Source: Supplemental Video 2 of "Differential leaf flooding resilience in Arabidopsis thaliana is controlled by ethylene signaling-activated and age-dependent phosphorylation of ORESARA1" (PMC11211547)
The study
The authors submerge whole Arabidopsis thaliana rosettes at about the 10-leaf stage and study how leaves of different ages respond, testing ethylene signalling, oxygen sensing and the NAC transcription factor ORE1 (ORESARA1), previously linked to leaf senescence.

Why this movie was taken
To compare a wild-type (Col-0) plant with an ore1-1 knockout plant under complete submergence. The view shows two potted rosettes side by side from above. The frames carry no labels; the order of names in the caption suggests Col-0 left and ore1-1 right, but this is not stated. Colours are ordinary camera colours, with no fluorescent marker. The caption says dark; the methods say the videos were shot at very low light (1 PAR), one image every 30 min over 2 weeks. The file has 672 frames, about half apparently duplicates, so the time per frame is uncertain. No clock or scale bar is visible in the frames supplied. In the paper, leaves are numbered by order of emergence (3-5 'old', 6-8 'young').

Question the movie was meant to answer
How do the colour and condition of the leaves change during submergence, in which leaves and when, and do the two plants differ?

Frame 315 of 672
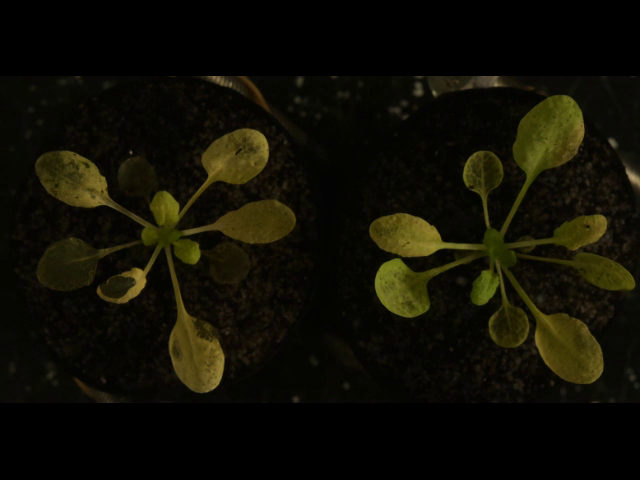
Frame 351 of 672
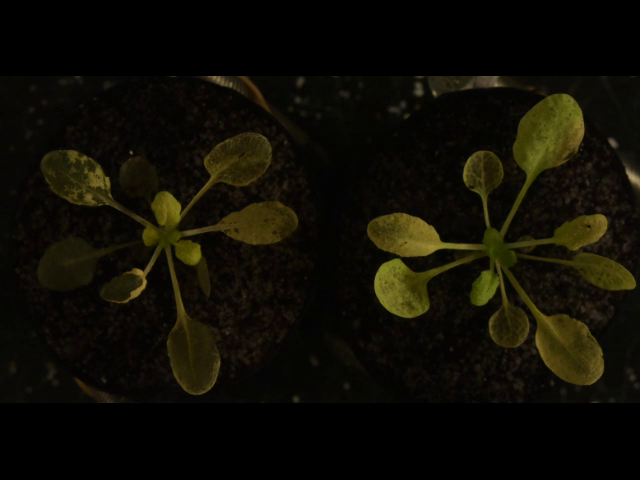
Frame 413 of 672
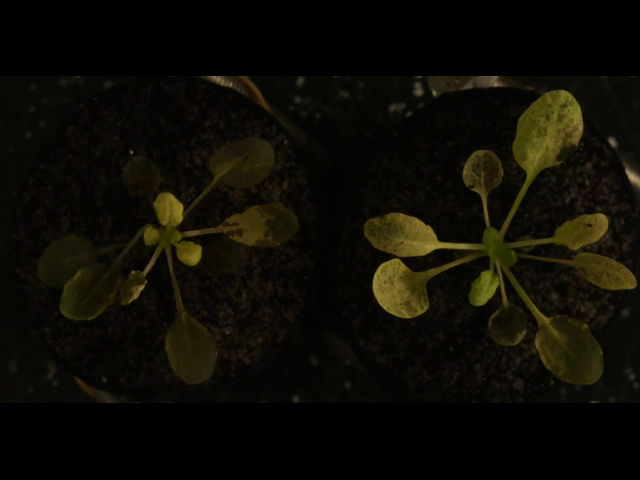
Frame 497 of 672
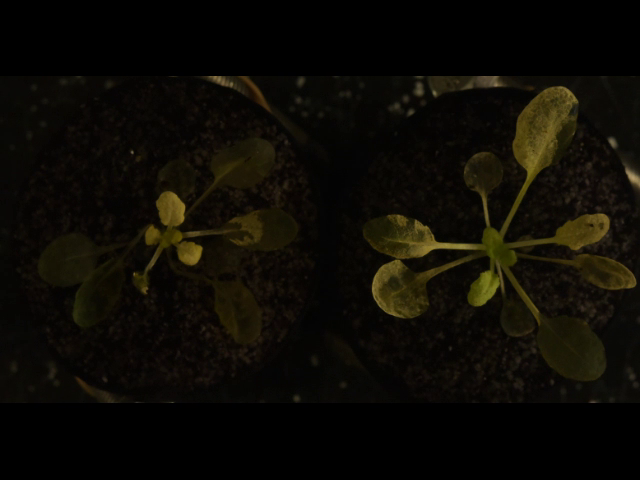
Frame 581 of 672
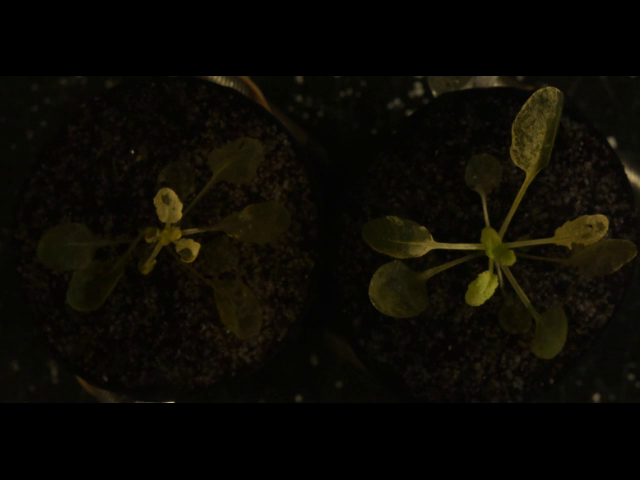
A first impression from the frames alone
Central leaves yellow when the plant's larger blades are collapsing, at different absolute times in the two plants. In the left plant the central leaves turn from green to yellow at about frames 307-364, while the upper-left, lowest and upper-right blades lose opaque tissue. In the right plant the toothed leaf and central leaves stay green until about 497 and turn yellow together by about 556, while the upper-left, lower-left and uppermost blades are breaking down. The young leaves therefore seem tied to the state of the older blades rather than to time under water. Inference: dying source leaves may stop supplying carbon and nitrogen, or release ethylene, reactive oxygen or other signals that end protection at the apex. If so, part of the apparent protection of young leaves without ORE1 could be indirect, through older leaves that last longer. With two plants, a general delay of every stage explains the coincidence equally well.

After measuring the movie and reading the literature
Youngest leaves yellow last in drowned rosettes
In three drowned Arabidopsis plants the central leaves yellowed after all the outer leaves, but clear fading began while most outer blades were still intact, which fits an age timetable better than collapse of the old leaves as the trigger, although no test of cause was possible.

The cause proposed by the first reader, that collapsing old blades end the protection of the centre, cannot be tested here: no movie removes or shades old leaves, and there is one ore1-1 plant and two Col-0 plants. What can be tested is timing.

The broad observation holds. All 23 outer leaves, in 3 of 3 plants, are half-yellow before any central leaf of the same plant. In the left plant central leaves reach half-yellow at frames 291-327, the apex at 363, and outer opaque area halves at 343. In the right plant the toothed leaf and cluster reach half at 505 and 551, and outer area halves at 525. The reported detail is wrong: the right toothed leaf is already half-way at 497 and unfinished at the end.

Collapse as the trigger fits poorly. Clear fading starts with 90-100% of outer opaque area present in 8 of 8 central regions that could be timed, or 82-98% in the left plant after colour-drift correction. In the right plant 0 of 8 blades were half-collapsed when the toothed leaf faded. In Video 1 leaves 8 and 9 are half-yellow with only 2 of 7 blades half-collapsed. Yet the oldest leaf had already collapsed in 2 of 3 plants, so a signal from the first deaths is not excluded.

An age timetable fits better but imperfectly. In the one plant with numbered leaves, 39 of 45 leaf pairs follow age. Leaves 8-10 nevertheless come later than the trend of leaves 3-7 predicts, 3 of 3, and a step at the centre fits as well as a straight line.

The right plant is also extra late at its centre: 1.70 times the left plant, against 1.35 for outer leaves. The two Col-0 plants differ by a steadier 1.3. That could mean longer supply from old leaves, direct ORE1 action in young leaves, or chance in one plant.

The paper already reports the order and the slower ore1 timetable (Figs 1A, 2, S7F), and models leaf age acting locally on ORE1 (Fig. 7). Its ethylene-insensitive plants, whose young leaves die faster though old ones last longer, count against a simple old-leaf trigger, with the caution that death was scored after recovery. It also suggests that old leaves feed young ones. A later paper by the group finds the same programme later in young leaves. What remains new is frame-level timing in three plants, and an untested idea.

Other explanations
1. Collapse of old blades triggers central yellowing (about 10%). For: with a raw ratio of 1.0, 7 of 9 central regions cross when 64-79% of outer area remains, including all three plants (the left apex, 44%, and Video 1 leaf 10, 57%, fall outside); the oldest leaf collapses before clear central onset in 2 of 3 plants. Against: after scaling each leaf, outer area at half-yellowing spreads from 28% to 89% over 9 regions; in the right plant the toothed leaf is clearly fading with 0 of 8 blades half-collapsed. In the paper, ein3eil1 and ein2-5 old leaves die more slowly but young leaves faster (Fig. 1C-D). This is suggestive only: death was scored after recovery, and the authors offer other causes.
2. Senescing (not yet collapsed) old leaves shorten central life through lost export or a signal (about 15%, untested). For: 23 of 23 outer leaves yellow first; extra central delay in the right plant; the paper suggests old leaves feed young ones. Against: nothing specific; the movies do not separate it from age.
3. ORE1 also acts within young leaves (compatible with the best explanation; would explain the extra central delay without any link between leaves). For: young Col-0 and ore1-1 leaves differ in chlorophyll at 4 days (Fig. 2D) and ORE1 protein is present in young leaves (Fig. 6A). Against: about ten times fewer genotype-dependent genes in young leaves (Fig. 4A); Fig. S7E shows no significant young-leaf difference between genotypes at the submergence end point.
4. Plant-to-plant variation as a large part of the delay (about 30%, can coexist): two Col-0 plants already differ by about 1.3-fold, though in different movies and cameras.
5. Camera drift (below 2% for the ordering; it does matter for the 10% onset, which I dropped).

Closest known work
PMC11211547 (source, opened) is the nearest: same order, same slower ore1 timetable; left as new are only the frame-level timing of central leaves against blade collapse in 3 plants, and the untested link. PMC13591405 (opened, passages; same group): old leaves at 4 days and young leaves at 6 days of submergence have close transcriptomes ('transcriptomic aging'), with suggested export of last nutrients; same programme later in young leaves; no old-leaf removal in the passages read. PMC7918785 (opened, passages): says whole-plant light status and metabolite transport between leaves affect darkening-induced senescence, citing Weaver and Amasino 2001 and Law et al. 2018 (neither opened); individually darkened leaves, not submerged rosettes. PMC4106440 and PMC8584998 (not opened): EIN2-ORE1 cascade and age gating of senescence, from titles and openings.

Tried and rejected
Withdrawn after rechecking: the 10% onset (too near colour drift); 'no step at the centre'; 'in order of age' for the main movie; 'Video 1 Col-0 nearly as late as the right plant' for central leaves; 'equal in every age class' for Fig. S7F (true at day 8 only). A raw common green/red threshold was not relied on because the cameras start at different ratios (about 1.17 and 1.27), though it favours the first reader. Steepest-change timing gave a false peak at 129 in the right cluster; it also placed the right toothed leaf (501) close to the fastest outer loss (489), which favours the first reader, but Video 1 leaves 8 and 9 (347, 321) well before it (439). Opaque area rechecked at three cut-offs; 24 frames/day rejected. Literature searches found no old-leaf removal test in submerged rosettes; they cover open PubMed Central titles and abstracts only.

